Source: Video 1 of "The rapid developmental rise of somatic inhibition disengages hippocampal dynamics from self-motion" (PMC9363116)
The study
The authors use two-photon calcium imaging in non-anaesthetised mouse pups during the first two postnatal weeks to ask how neuronal activity in hippocampal region CA1 relates to the animal's own spontaneous movements, and which local circuits are involved.

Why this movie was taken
It is the first of three examples from pups at postnatal day 5 (P5), each centred on the onset of a twitch, a brief spontaneous movement occurring within a period of rest. Neurons express the calcium indicator GCaMP6s (virus injected at birth, synapsin promoter; shown in grey, brighter when calcium rises). CA1 is viewed through a glass window implanted the same day after the overlying cortex was removed; fields were chosen to sample mainly the pyramidal cell layer. There is one panel. A letter T in the upper-left corner indicates the twitch. Images were acquired at about 9 Hz, with fields of about 400 × 400 µm (2 µm per pixel); playback is 2× speed. No clock or scale bar is visible in the two frames checked. The pup's strain is not stated for this movie.

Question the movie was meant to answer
Does calcium activity in CA1 cells differ before, during and after a twitch, and if so, when, in how many cells and where in the field?

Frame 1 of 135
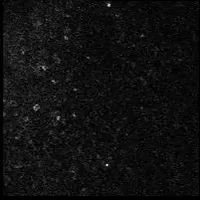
This is CA1 of a five-day-old mouse, where young pyramidal neurons are packed into a cell layer among scattered GABAergic interneurons. Synapsin drives GCaMP6s in neurons generally, so the label alone cannot separate the two types. When a neuron fires, calcium enters through voltage-gated channels and the indicator brightens; GCaMP6s decays over about a second or more, so it reports recent spiking, blurred in time. From other work, hippocampal activity at this age comes in intermittent synchronous bursts, and feedback from twitches can reach CA1, probably through entorhinal and other inputs. Local interneurons are also wiring up, and whether their GABA mainly excites or restrains the network is a central issue. The experiment asks how CA1 firing changes around one twitch.

Now the pup shows no marked twitch (no T), and the network is nearly silent: only a handful of scattered cells stand out, with no coactive cluster. One is a ring about 13 µm across, as expected for a soma whose indicator is kept out of the nucleus. The smallest bright points could be processes, partly focused somata or constantly bright cells; one frame cannot show which are firing. Most neurons are invisible at rest because GCaMP6s is dim at low calcium, so darkness does not mean absence of cells. The slightly brighter haze on one side probably reflects uneven expression or depth.

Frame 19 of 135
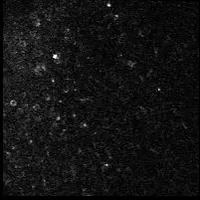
CA1 passes through a small, loosely grouped rise in activity well before the marked twitch: over the first two thirds of a second about twice as many spots stand out, mostly on the hazier side, and then most begin to sink. Near the edge of that side a new ring-shaped soma brightens to a peak about midway and dims. The ring seen at the start brightens a little before it fades, and a soma farther along the same side also gains calcium. Onsets this close together suggest weak shared synaptic drive, though chance overlap is possible in so short a stretch. The slow declines fit brief firing followed by calcium clearance and GCaMP6s decay.

A compact spot beside a faint soma turns on abruptly near the middle of this interval and stays very bright, suggesting repeated firing or a large calcium load. It could be a small cell body or part of a neurite; its shape does not identify an interneuron. Another small point appears late, far across the field, so these onsets do not form a spreading wave. With no T yet, the rise probably reflects local or background input rather than feedback from the marked twitch.

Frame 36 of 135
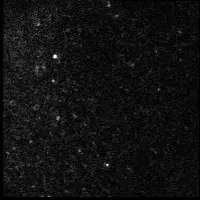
CA1 settles further toward silence before the twitch: calcium falls in several cells that were active, and no group of neurons replaces them. The ring-shaped soma near the edge of the hazier side fades gradually, as does the small point that came on late across the field. This fits calcium extrusion and indicator decay after firing has stopped. Another small point brightens briefly on the far side, then weakens without recruiting neighbours, so input still appears sparse.

The compact spot beside the faint soma behaves differently, staying near its peak for most of this interval of about a second. Continued spiking could hold it there, but GCaMP6s decay is itself about this slow, and display saturation could hide an early decline. The bottom point also persists, whereas the top one dims, so the top point may have been a slow transient. With no T yet, this is the low baseline against which to judge any twitch response.

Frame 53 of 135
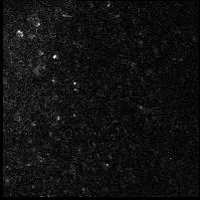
A few CA1 neurons become active again before the twitch, so the silence of the previous interval was only a lull. On the hazier side, a soma already beginning to brighten is joined by a neighbour about 40 µm away, whose ring of cytoplasm goes from invisible to bright within about 0.2 s and stays lit. Such a fast rise and sustained signal fit a spike burst followed by slow GCaMP6s decay. A compact point roughly 150 µm away and a very faint one across the field appear at about the same time, so a weak shared input is possible, but so is chance. The first soma's earlier start argues against one synchronous event.

A thin streak also appears late near the top of the field, perhaps a calcium-filled neurite. The compact spot beside the faint soma, which had seemed fixed at its peak, loses about a third of its signal, so it behaves as a slow calcium transient and not as a permanently loaded cell. The top point changes little while the bottom one weakens, so neither is a firm marker of firing. Still without a T, this remains sparse pre-twitch activity.

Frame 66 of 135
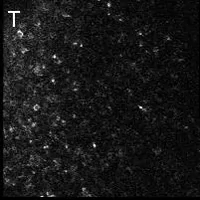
CA1 leaves its sparse state shortly before the twitch is marked. About 0.3 s ahead of the T, the ring that stood out at the opening and had since faded lights up again within about 0.2 s. Before the T appears, the number of bright spots has roughly doubled, including a cell with a short tapering process on the sparser side, more than 200 µm from the ring. With the T on, dozens of somata and points are bright across the field, densest on the hazier side, with no travelling front.

This early, distributed start suggests shared input but does not fit feedback from the marked onset: in neonatal rats under anaesthesia, hippocampal responses to somatosensory stimulation peak about 190 ms later (PMC10217913). Ongoing activity, a central command, or movement that began before its mark could explain it. The last is plausible because the field's edge shifts by about 2 µm just before the T, probably as tissue motion is corrected. Feedback and local amplification may drive the continued growth. The once-dominant compact spot falls to less than half its peak contrast before rising again, so not every cell joins at once.

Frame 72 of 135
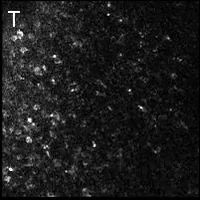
CA1 keeps recruiting neurons while the twitch mark is on, but in a staggered way: new cells switch on as an early responder declines. The ring-shaped soma that lit before the T loses about a quarter of its signal within 0.3 s. About 65 µm away, another soma goes from invisible to a bright ring, a compact cell between them brightens steadily, and a spot further along the hazier side appears abruptly and stays bright. A tapering process also fills with calcium, probably a dendrite of an active neuron. The spaces between cells on the hazier side brighten too, as expected if fine dendrites and axons share the activity, though blurred light from cells out of focus would add to it. More than 200 µm from the new ring, on the sparser side, a small cell brightens as well, so there is still no travelling front.

This spread in onset fits outlasting afferent drive or recurrent local excitation better than one synchronous volley, though differing spike counts and indicator levels could also stagger the rises. The field's edges again shift by about 2 µm, probably as tissue motion is corrected, so a small change of focus may contribute to individual appearances. It would not easily explain the smooth, field-wide rise.

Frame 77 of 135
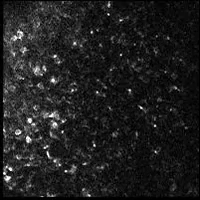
CA1 activity outlasts the marked twitch: the T is gone, yet neurons on both sides are still gaining calcium. A faint soma about 25 µm from the recently lit ring brightens over successive frames into a clear ring, and another soma about 60 µm away rises beside a brightening cluster. The earliest responder keeps dimming, so membership of the active group turns over while activity continues. Recruitment on the sparser side is strong now, where many small points brighten or appear, so the response is not purely local.

These rises are spread over only about 0.3 s, close to the rise time of GCaMP6s itself: in mouse sensory neurons a single spike takes around 200 ms to reach its peak (PMC5898788). Spikes late in the marked period could therefore account for much of this growth. Lasting afferent input or recurrent excitation may add to it, and the T may not mark the movement's true duration. The tapering process brightens further as points appear beyond its tip in line with it, probably in-focus stretches of the same dendrite. Inhibition is not yet evident: fading in a few cells fits simple calcium clearance.

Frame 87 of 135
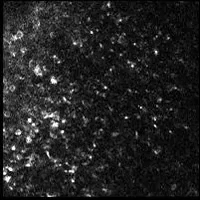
CA1 reaches the crest of the response after the T has gone: the group of active neurons keeps widening, but the overall rise is slowing. On the hazier side, a compact cell roughly 30 µm from the bright ring climbs from a weak signal to bright through the interval. A small point farther along follows, while a soma midway along that side grows brighter and fuller. On the sparser side, several separate points switch on and last, as the cell with the tapering process and a nearby compact point dim. The diffuse signal between cells has also risen on both sides, so neurites probably share in the activity.

The new onsets start about 0.3 to 0.5 s after the T, later than a slow GCaMP6s rise from spikes during the mark would comfortably explain. Some spiking therefore probably continued, driven by recurrent excitation, prolonged afferent input or unmarked movement. Movement is a real candidate, because the field's edge still shifts by 2–4 µm during this interval, probably as tissue motion is corrected. A small focus change could also reveal some faint rings. Fading is still cell by cell, so the frames show no network-wide inhibition yet.

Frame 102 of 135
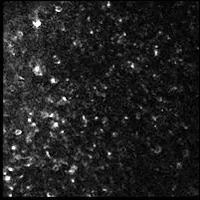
CA1 holds near the crest of its response and then begins a slow, uneven decline: more neurons lose calcium than gain it, yet most that were bright at the start of this interval are still bright about 0.9 s later. On the hazier side, one soma ring and some compact cells dim at different rates, and several small points on the sparser side weaken, while other cells hold or brighten. This patchwork fits reduced spiking followed by calcium clearance and GCaMP6s decay. Inhibition may help end the firing, but the frames cannot separate it from waning excitation.

A soma near the hazier edge breaks the trend. It is the same cell that brightened before the twitch, and its faint ring now fills to very bright within about 0.4 s and stays so, suggesting a strong spike burst; display saturation hides any later change. About 50 µm away, another ring lights up later, and a ring more than 200 µm off stays bright as its neighbours fade. Starting about a second or more after the T, these two onsets could be a return to ongoing firing, but the field is still broadly active, so delayed recurrent drive is as likely.

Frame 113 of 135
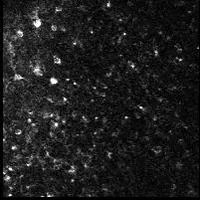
CA1 activity drains away but remains far broader than before the twitch. Many cells lit during the wide recruitment keep dimming, including the ring that had stayed bright, which fits calcium clearance with little new spiking. Against this decline, an angular soma at the hazier edge goes from a dim signal to bright within about 0.4 s. A thin line then joins it to a streak tens of micrometres away that was already glowing before the soma lit. The streak could be the cell's own dendrite, activated first by synaptic input, or another neuron's fibre lying in line with it; a spread of calcium outward from the soma is not what the order shows. In-plane branching might suggest an interneuron, but the strongly firing soma nearby also shows a process in the plane, so this is weak evidence.

Within about 90 µm of the angular cell, the faint soma beside the former compact spot fills into a ring, and an already bright compact cell brightens again. Near the strongly firing soma, one new cell lights up and a neighbour active before the twitch rises again. These onsets, about two seconds after the T, favour ongoing local activity over direct twitch feedback. An angular cell turning on now cannot explain the decline that preceded it.

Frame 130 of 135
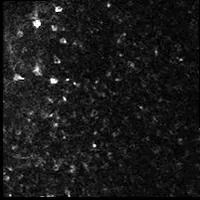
CA1 drains further, and the neurons still firing are mostly on the hazier side, although bright cells remain several times more numerous than in the quiet before the twitch. Small points across the sparser side dim or vanish, and so do two rings near the hazier edge, as expected when calcium is cleared without new spikes.

The angular cell instead stays bright for the whole interval, about a second, so it has probably fired again or is clearing a large calcium load slowly. Its thin processes recur in the same places, which supports real neurites. An interneuron active as its neighbours go quiet could be restraining them, but this is only a coincidence in time, and its type is unproven.

About 115 µm away, a soma rises from background over roughly 0.4 s and holds. A compact point more than 200 µm from that soma, lit earlier around the twitch, switches on again at about the same time and persists. A cell near the strongly firing soma keeps gaining calcium, as does the ring on that soma's other side. These isolated onsets, more than two and a half seconds after the T, look like ongoing background activity with no second network-wide burst.

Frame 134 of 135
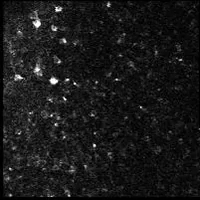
CA1 changes little over these last few frames, only about 0.2 s. The strongly firing soma and the compact cell near the angular one stay bright, so they are still firing or clearing a large calcium load slowly. A ring about 50 µm from that soma is also at its brightest around now, so single cells continue to fire. The angular cell holds its signal, while its thin process is harder to follow in this grainier frame, which need not mean that spiking has slackened. No new group of neurons joins in.

The movie ends with the twitch-related activity reduced but not gone: bright spots are still about four times as numerous as in the lull before the twitch, mostly on the hazier side. Overall, sparse firing gave way to broad, staggered recruitment that began just before the mark, peaked after it, then declined unevenly. The decline needs no more than waning drive and calcium clearance. Showing active inhibition would need many twitches averaged and interneurons identified or manipulated.

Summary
The file repeats images: its 135 frames hold 72 distinct acquisitions, so at about 9 Hz the movie covers about 8 s of real time. In this P5 CA1 field, neurons reported spiking through GCaMP6s calcium signals, which outlast the spikes by a second or more. During the first three seconds (frames 1–53), a small loosely grouped rise faded into a lull, then a few somata and points lit one by one. Activity broadened from about 0.3 s before the T (frame 57), led by a ring seen at the opening. Dozens of cells and processes were bright while the T was on (frames 62–73, about 3.7–4.3 s). Cells kept joining afterwards, and the field signal crested near frame 89 (about 5.2 s), so some spiking probably continued through lasting afferent input, recurrent excitation or unmarked movement. No front crossed the field. The signal stayed near its crest for almost a second, then fell unevenly as a few cells fired late. At the end activity was lower but still above the opening level. Waning drive and calcium clearance can explain the decline; added inhibition is possible but not shown.

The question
Partly answered. Calcium activity clearly differs around this twitch. Before it, roughly 15–30 bright spots are visible at a time (frames 1–53). They number about 60 early in the T (frame 66), about 120 near the crest (frame 87) and about 80 at the end (frame 134). Spots include neurites, so these are not cell counts. Active cells lie on both sides but are densest on the hazier side, where better expression or focus could exaggerate the difference. The rise starts too early to be only feedback from the marked onset, so the movie does not establish that the twitch drives the activity. Nor can it separate inhibition from fading excitation. The two companion P5 examples also brighten after their T, by about 1.4-fold. One P12 example rises only slightly and then sinks below its baseline, which would fit stronger restraint by that age but could also come from focus or motion. Chosen examples cannot show what is typical.

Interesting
1. The calcium rise precedes the mark by about 0.3 s, and the field's edge starts to shift by 2–4 µm about 0.2 s before it and stops about 0.7 s after it ends. The body may have moved longer than the T shows, or activity may have started centrally. Confidence is good for the order, low for the cause. Test: align CA1 activity to muscle recordings over many twitches.

2. The brightest cells change place: between frames 77 and 134 their brightness-weighted centre on the hazier side moves about 60 µm, because early cells fade and a few late ones stay strong. Both halves joined the main rise, so this is not a clean sequence of subgroups. Test: map onset order over many twitches and compare with shuffled data.

3. An angular cell with thin branches lights up late (frames 105–109), after an aligned streak was already glowing, and stays bright to the end. It may be an interneuron, but confidence is low, and it cannot explain the decline's start. Test: label GABAergic cells, then silence them after twitches.

4. Many responders are points or streaks (frames 77 and 102). Some are probably dendrites, so counting spots could overestimate active neurons. Test: image volumes with soma-targeted GCaMP and a structural marker.

